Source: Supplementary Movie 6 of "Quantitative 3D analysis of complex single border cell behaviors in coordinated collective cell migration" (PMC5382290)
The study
The authors film border cell clusters migrating between nurse cells towards the oocyte in isolated, live Drosophila egg chambers, and build software to segment and track every cell in 3D. A cluster is a central pair of non-motile polar cells surrounded by border cells.

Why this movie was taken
It is one of several computer reconstructions used to follow individual cells within a wild-type cluster. It is not raw fluorescence: surfaces are nuclei segmented from confocal stacks (histone-RFP driven by Upd-Gal4 and slbo-Gal4). Each colour is one tracked nucleus, for identity only; greys are polar cells, other colours border cells. The yellow line is the polar axis, through the centres of the two polar cells; the pale grey sheet is probably the plane perpendicular to it. Two insets show dots joined by lines in a box; their view and dot colours are not explained. The printed number is a time point, not minutes; stacks were taken every 1–1.5 min. No scale bar. Many file frames are repeats.

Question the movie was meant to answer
How are the individual cells arranged relative to one another over time?

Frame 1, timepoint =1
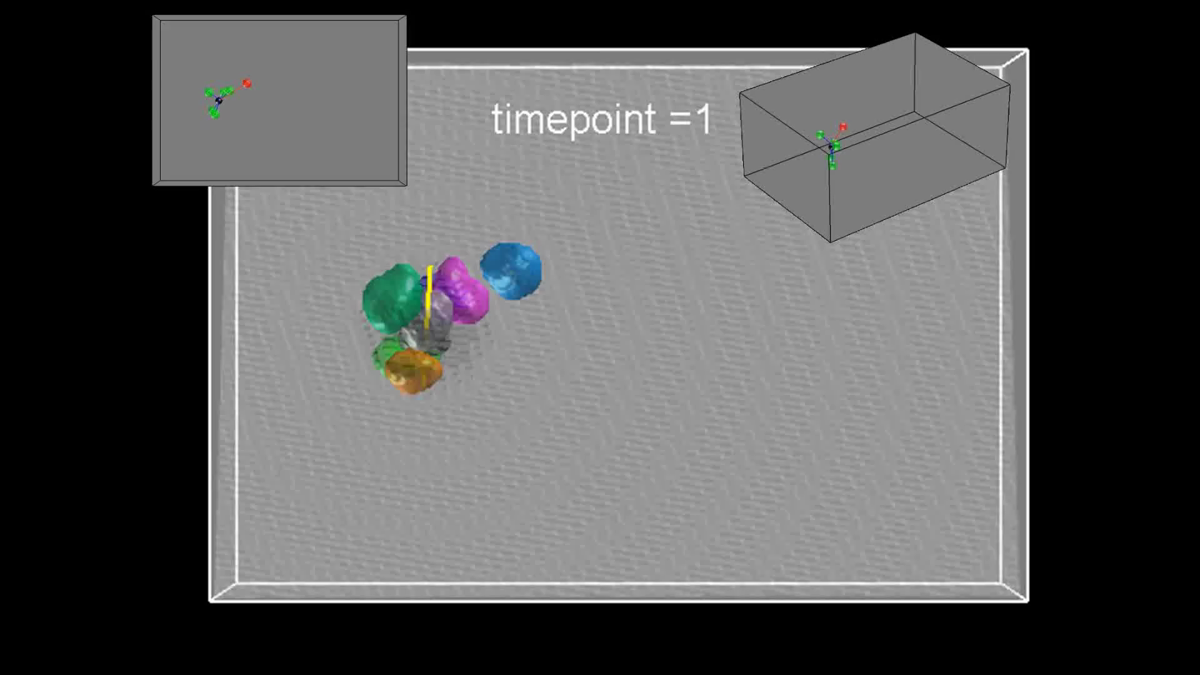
A border cell cluster is a small migrating tissue: two polar cells, which cannot move themselves, are carried by the border cells around them. From other work, polar cells secrete Upd, which activates JAK/STAT signalling in neighbouring follicle cells and makes them motile. PVR and EGFR then read ligands from the oocyte and bias Rac-driven protrusion at the front, while E-cadherin grips the nurse cells and holds the cluster together. Cells can exchange the lead position, so the reconstruction asks whether each keeps its place relative to its neighbours and the polar pair. Because only nuclei are shown, protrusions and cell contacts must be inferred.

At this first time point the cluster is already organised around its core. The polar nuclei sit close together at the centre, with about five border cell nuclei packed around them, some partly hidden. One further border cell nucleus stands apart, beyond the nearest flank of the group. It probably belongs to a leading cell whose body stretches forward while staying attached, though a trailing or late-joining cell would look similar in a single frame. The polar axis lies steeply across the line from the core to this outlier. Direction of travel and any exchange of positions cannot yet be judged.

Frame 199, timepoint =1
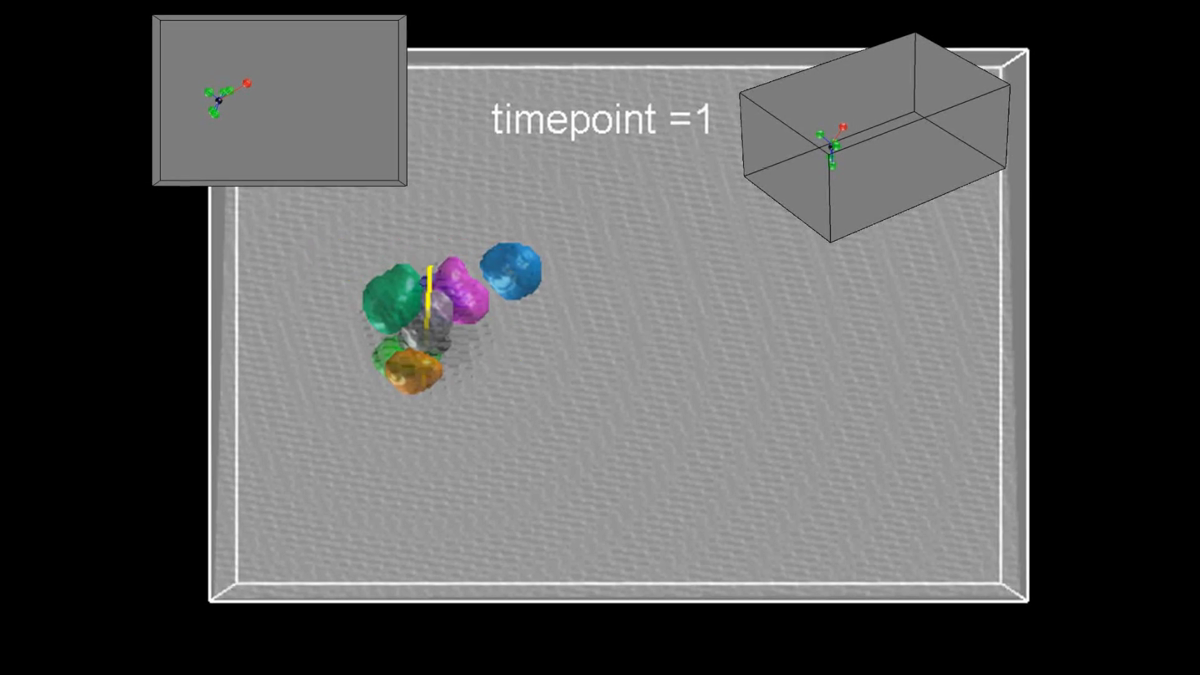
The cluster has not moved: the time point is still 1 and every nucleus holds its place, so this pause says nothing about how stable the arrangement is. During it, the authors' arrows pick out two border cells on either side of the polar axis, and a dashed path leads from the outlying cell, past the nearer of the two, to the gap between them at one end of the axis.

The marks probably announce a rearrangement still to come, with the outlier moving in between these two neighbours. To do that, border cells would have to loosen and remake E-cadherin contacts while the cluster stays together. If the outlier is the leader, such a move would mean giving up the front, perhaps as its protrusion retracts and another cell's Rac activity dominates. A late joiner inserting itself could follow the same path, so its role remains open.

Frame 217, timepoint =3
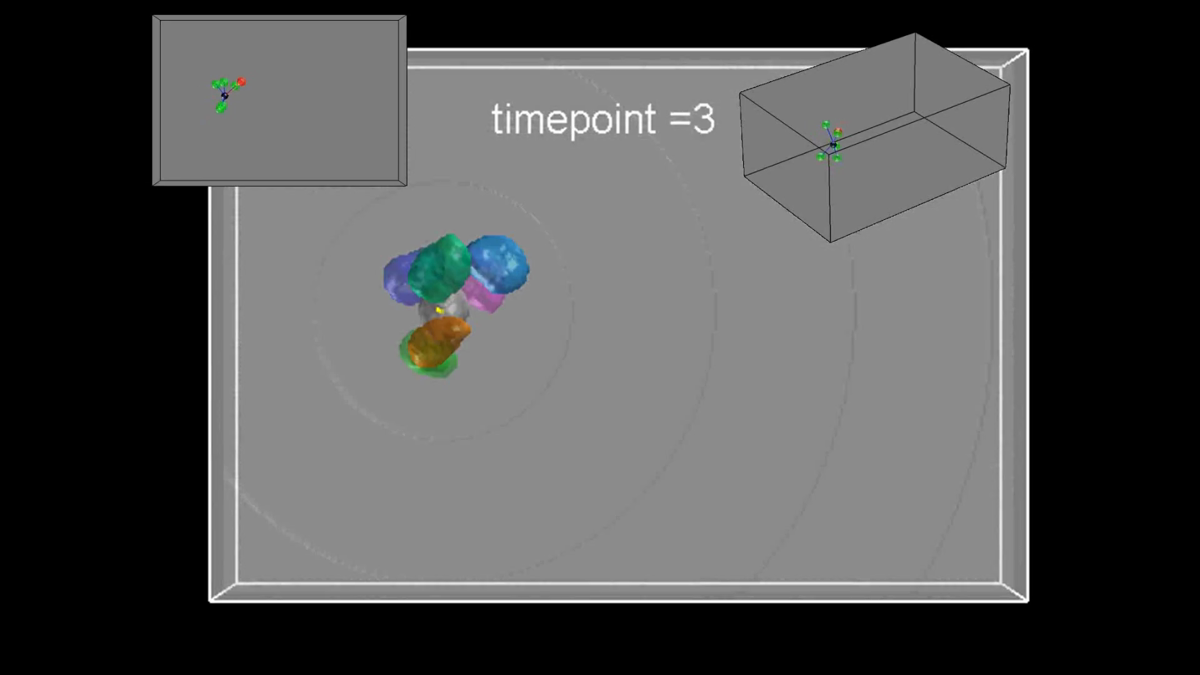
The cluster is closing up around its outlying border cell, and the insertion predicted earlier has begun. Over two time points, roughly 2–3 minutes, that cell's nucleus drew back by about a quarter of a nuclear width while the polar pair shifted toward it. It came to lie over its nearest neighbour and now rests against the marked neighbour on the other side, which moved most, nearly a nuclear width. In the authors' companion reconstruction of this cluster's cell surfaces (Supplementary Movie 10), this cell is already joined to the group at time point 2, and its forward extension is about half as long at 3. That favours a leading cell retracting while the cluster catches up over a late joiner docking.

The core is turning too. The polar axis now points almost along our line of sight, and a border cell that was almost hidden has emerged beyond the second marked neighbour, deeper in our view. The polar cells are non-motile, so the surrounding cells probably turn them through adhesive contacts, although small shifts between two close nuclei can swing the axis. My earlier "steeply across" described only a projection: the broad, facing sheet suggests the axis already ran largely in depth.

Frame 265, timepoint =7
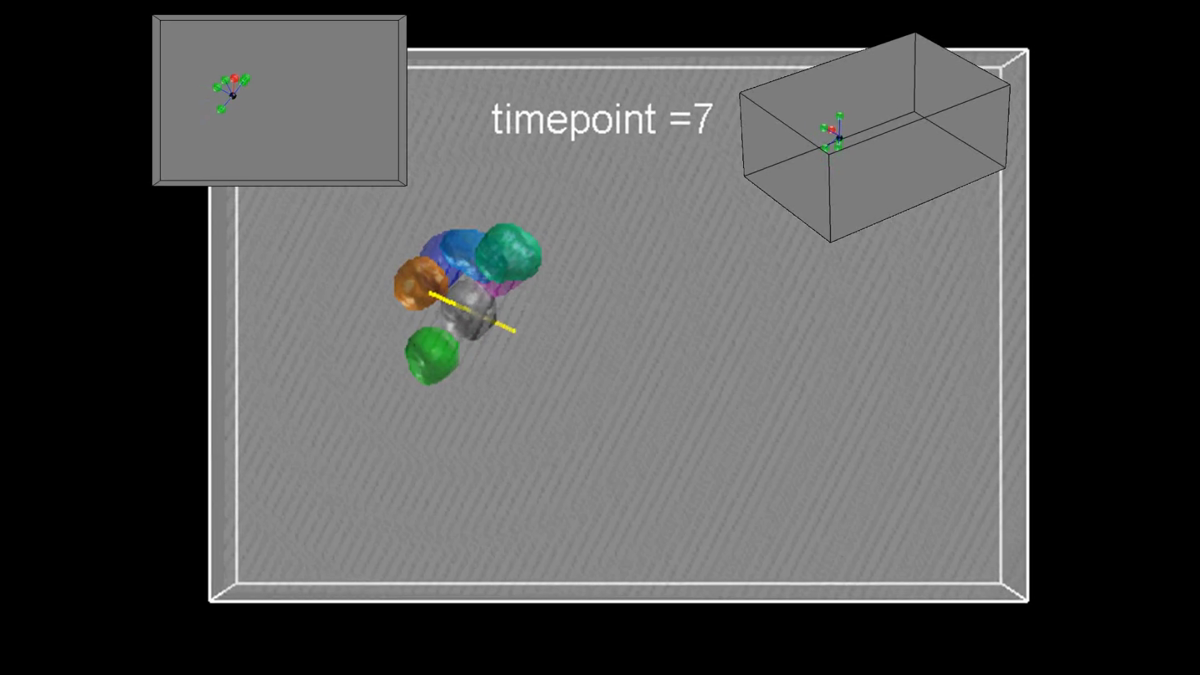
The outlying border cell has moved into the cluster, exchanging order with a neighbour. Over four time points (4–6 minutes), its nucleus passes behind the marked neighbour it was lying against but in front of the other marked cell, so it goes between the two in depth. It emerges on the far side, while the nearer neighbour shifts outward to occupy the exposed flank. In the insets the highlighted dot, which appears to track this cell, moves from the end of the fan to between other dots.

A second near-side border cell slides around the core in the same sense as the exposed neighbour, and the former outlier travels the opposite way. The border cell on the opposite side of the core, the far-flank cell, barely moves. Rigid tumbling cannot explain this: with depth taken from the two insets, one rotation accounts for only about an eighth of the cells' movement. They slip past one another, probably by remodelling E-cadherin contacts under local actomyosin pull. The polar axis swings abruptly across our view between time points 5 and 6, probably because the moving border cells drag the passive polar pair.

The core advances only about half a nuclear width. In the companion surface reconstruction, a new extension grows from the exposed flank at 6–7 while the former outlier has none there, so a leader probably hands over the front.

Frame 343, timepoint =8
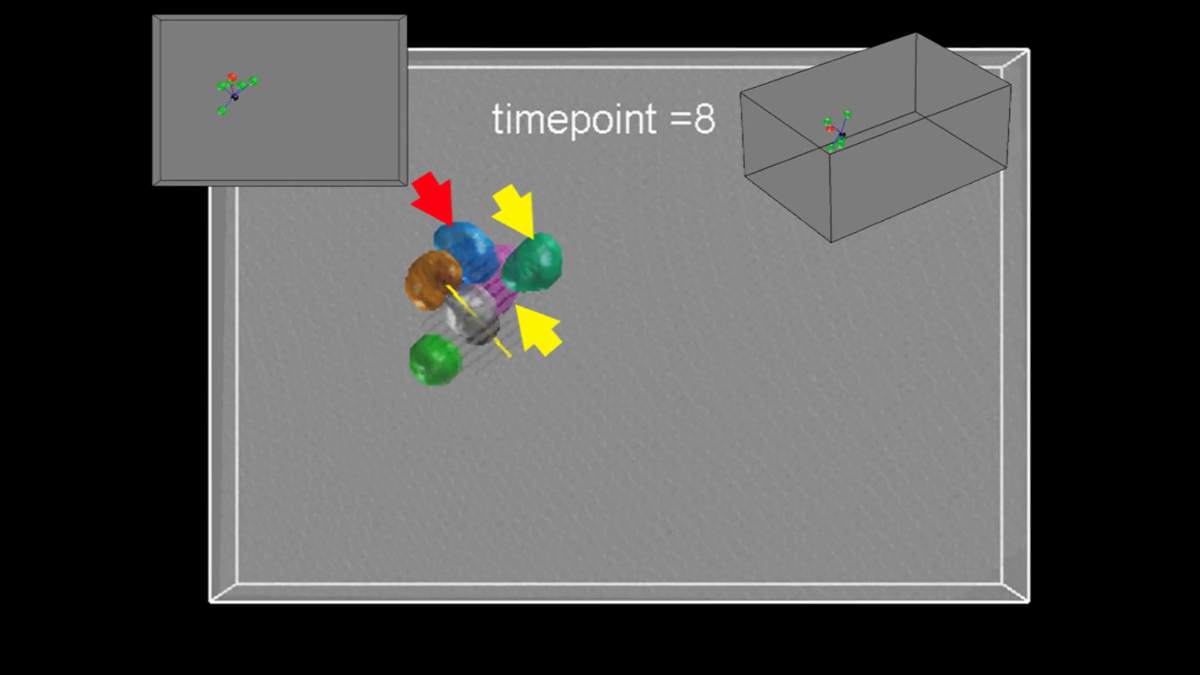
The former outlier completes its exchange: its nucleus, which the authors now mark, lies in the cluster's rim, overlapping the place where another border cell was visible and next to the border cell beside the polar axis. In one step, about 1–1.5 minutes, the neighbour it passed shifts the opposite way, so a gap opens between the two nuclei and that neighbour holds the exposed flank. The authors' other two arrows pick out this cell and the deeper one now uncovered beside it, the pair marked at the start. In this view the mover lies beyond both, but in the insets it sits at a depth between them, as it did while passing. The predicted insertion therefore took place mainly in depth.

The polar axis tilts further while the far-flank cell barely moves, again favouring local sliding over rigid rotation. Border cells probably trade E-cadherin contacts with one another while staying anchored to the polar pair. The cell now hidden is probably behind the mover or beneath the core. The companion surface reconstruction shows the cluster's main forward extension on the flank held by the exposed neighbour, which is probably taking the lead, although that surface is not assigned to a cell.

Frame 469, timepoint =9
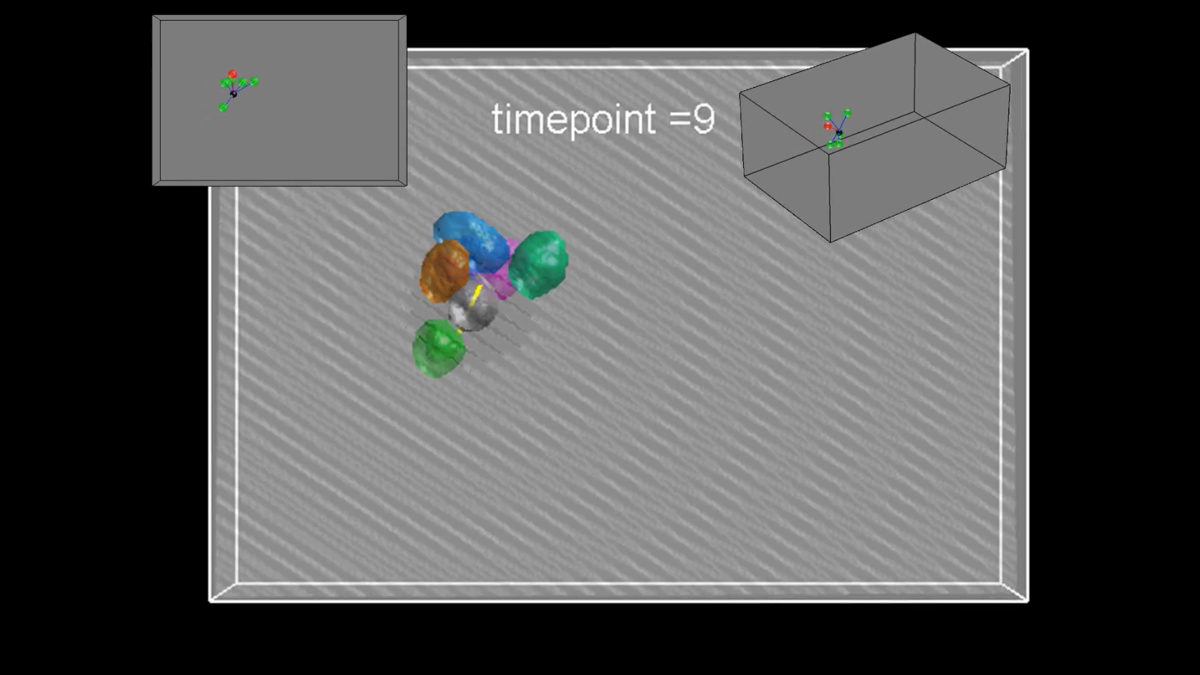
The cluster holds its new order: the former outlier stays in the rim between the border cell beside the polar pair and the neighbour it passed, which keeps the exposed flank. The exchange has therefore lasted one more time point (1-1.5 minutes), with little net advance. The mover's nucleus now looks elongated, and its inner end reaches across the deeper marked cell, narrowing the gap to the exposed neighbour. Squeezing between adherent neighbours could stretch a nucleus this way, though a changed viewing angle or segmentation error could too. The far-flank cell and the one beside the polar pair shift slightly inward, a modest tightening that would fit continued E-cadherin adhesion.

The projected polar axis swings by about 65° while the surrounding nuclei barely change places. That weakens my explanation that moving border cells drag the polar pair around: with the axis running largely in depth, small shifts between the two polar nuclei can reverse its apparent tilt.

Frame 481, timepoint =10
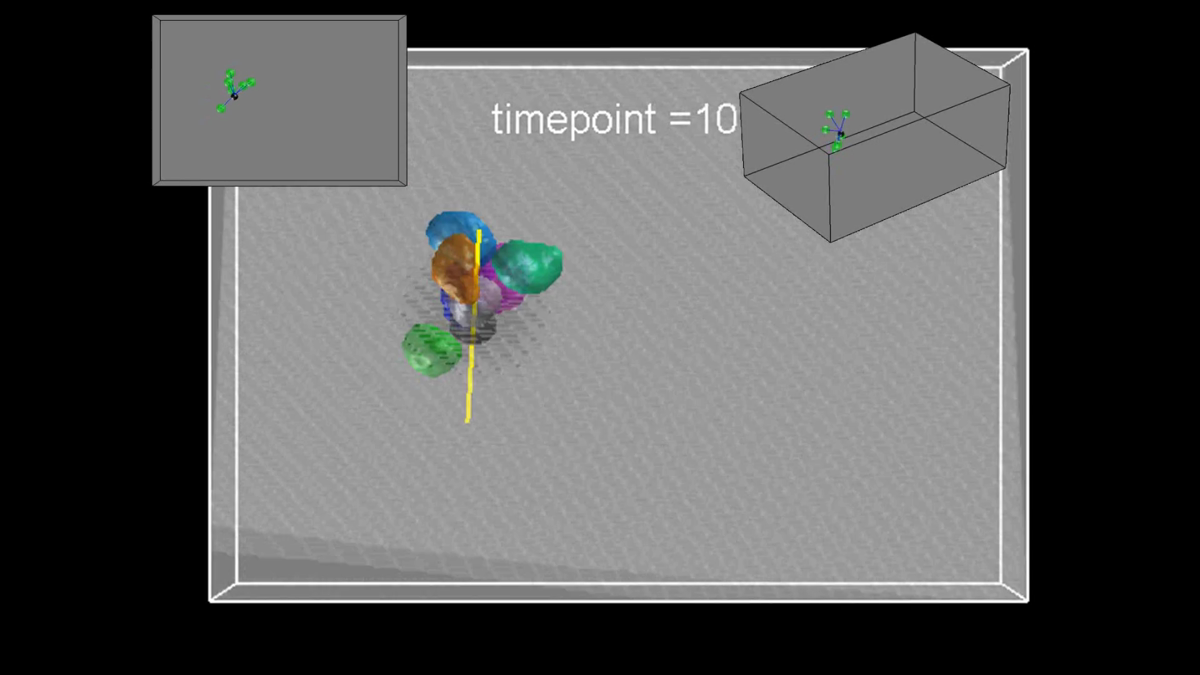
The cluster keeps its new order for another 1-1.5 minutes while its cells resettle. The former outlier stays between the border cell beside the polar pair and the neighbour it passed, which still holds the exposed flank, so the swap looks more lasting than a brief fluctuation. The mover's nucleus appears shorter and its inner end has left the gap, but much of this comes from the near-side cell sliding over it. Its visible outline is still elongated, so nothing here shows that squeezing has been relieved. The authors' highlighted dot has gone, perhaps because they consider the exchange finished.

The cell beside the polar pair leans inward over the core, and part of a deep border cell becomes visible alongside the polar nuclei. If this is the missing sixth cell, it lies beneath the core more than behind the mover. The polar axis projects longer as it tilts out of depth, while neighbours keep their order, again suggesting small shifts within the polar pair.

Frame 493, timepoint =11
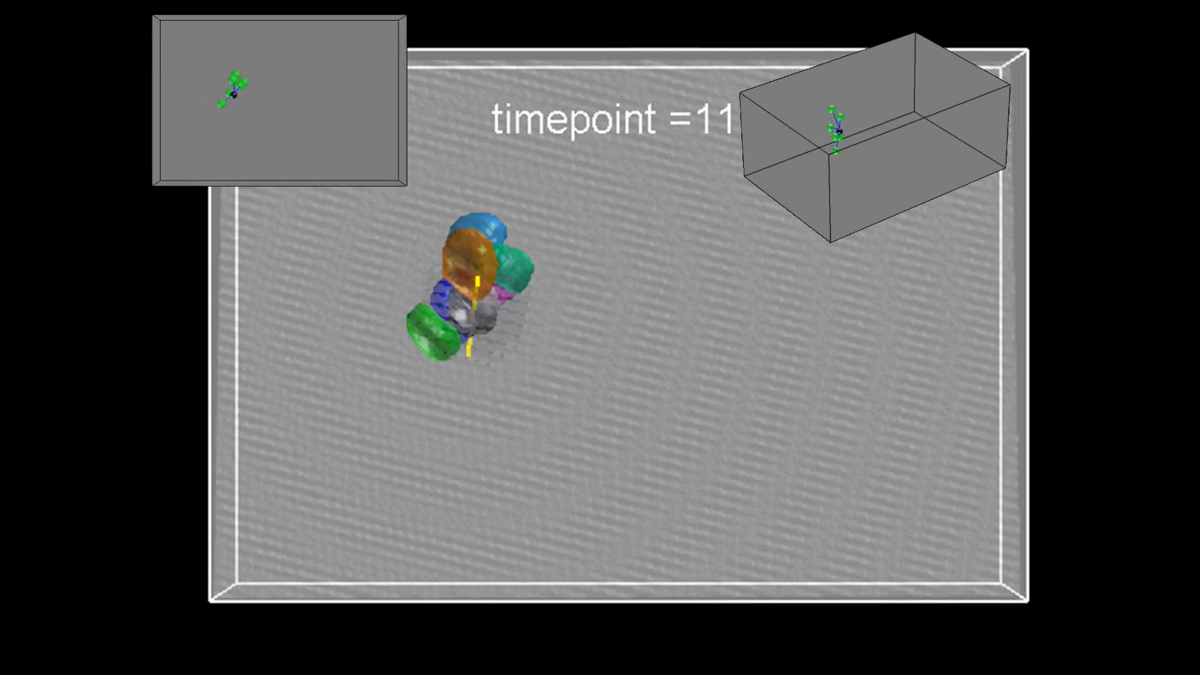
The cluster looks narrower around its core while keeping its new neighbour order. In this step (1-1.5 minutes) the exposed neighbour slides inward, so the border cell beside the polar pair now partly covers it, and the deeper marked cell is almost hidden. The far-flank cell closes up to the core. The former outlier still lies between the same two neighbours, so the swap persists.

The narrowing is probably not a true contraction: in the insets the nuclei are spread at least as widely in depth, and their average distance from the core hardly changes. A partial roll is one explanation, because the near-side cell shifts toward the exposed flank, the exposed cell slips behind it, and a deep cell emerges on the opposite side of the core. The far-flank cell's inward move is not explained by a roll alone, so cells probably slide locally as well, exchanging E-cadherin contacts. The deep cell's position supports it lying beneath the core.

The polar pair stays almost in place as its axis tips back into depth. With so little net advance, the cells appear to be reorganising on the spot.

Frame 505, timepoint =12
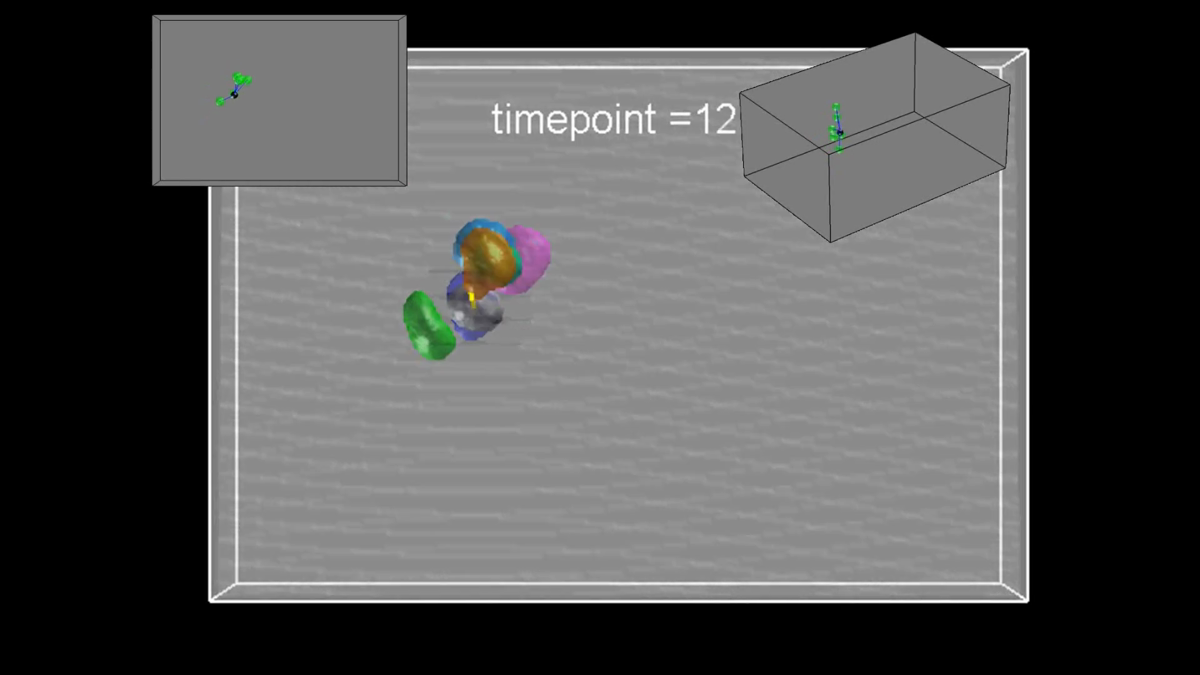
The cluster changes neighbour order again: the deeper marked cell comes out from beneath the others and takes the exposed flank, while the cell that had held that flank slips behind the border cell beside the polar pair, leaving only a sliver visible. Some of the deep cell's apparent growth is simply uncovering, but its nucleus also reaches farther out than before. One step (1-1.5 minutes) suffices, so the outer position was held only briefly. In the companion surface reconstruction, the forward extension on this flank shortens in the same step, so the former occupant is probably losing the lead.

These two cells lie at different depths, so a roll could carry them in opposite directions. However, the near-side cell, nearer to us than either, moves the same way as the deep one, which a single roll does not explain. They probably slid past each other by trading E-cadherin contacts, though depth hides whether they touch. The former outlier stays in the group, now stacked behind the near-side cell. The far-flank nucleus separates slightly from the core, so nuclei did not move in together. The polar pair stays central, its axis nearly end-on.

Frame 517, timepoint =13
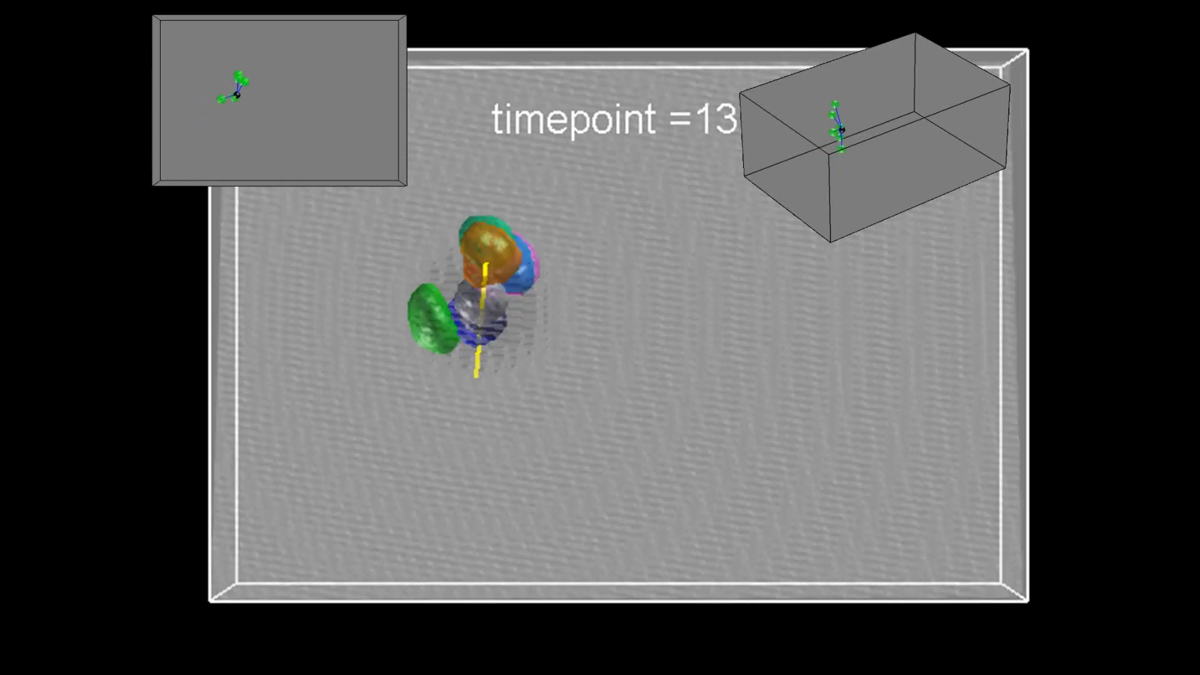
The cluster rearranges again, and the former outlier moves back outward. In one step (1-1.5 minutes) its nucleus passes behind the border cell beside the polar pair and emerges on the exposed flank, covering the deeper marked cell, which drew in slightly and now shows only as a rim. The neighbour it originally passed emerges on the side it left. This reverses their earlier order, so the swap I called lasting was temporary; neither the deep cell nor the earlier flank holder kept the outer place.

The two nuclei moving in opposite directions around a nearly stationary neighbour would fit border cells circulating past one another by remodelling E-cadherin contacts. However, they were stacked in depth, so a small roll of that subgroup, or swapped identities in tracking, could look similar.

The far-flank cell closes against the core, overlapping the deep cell's edge, while the polar pair barely moves as its axis tips out of depth. The cluster stays compact with little net advance.

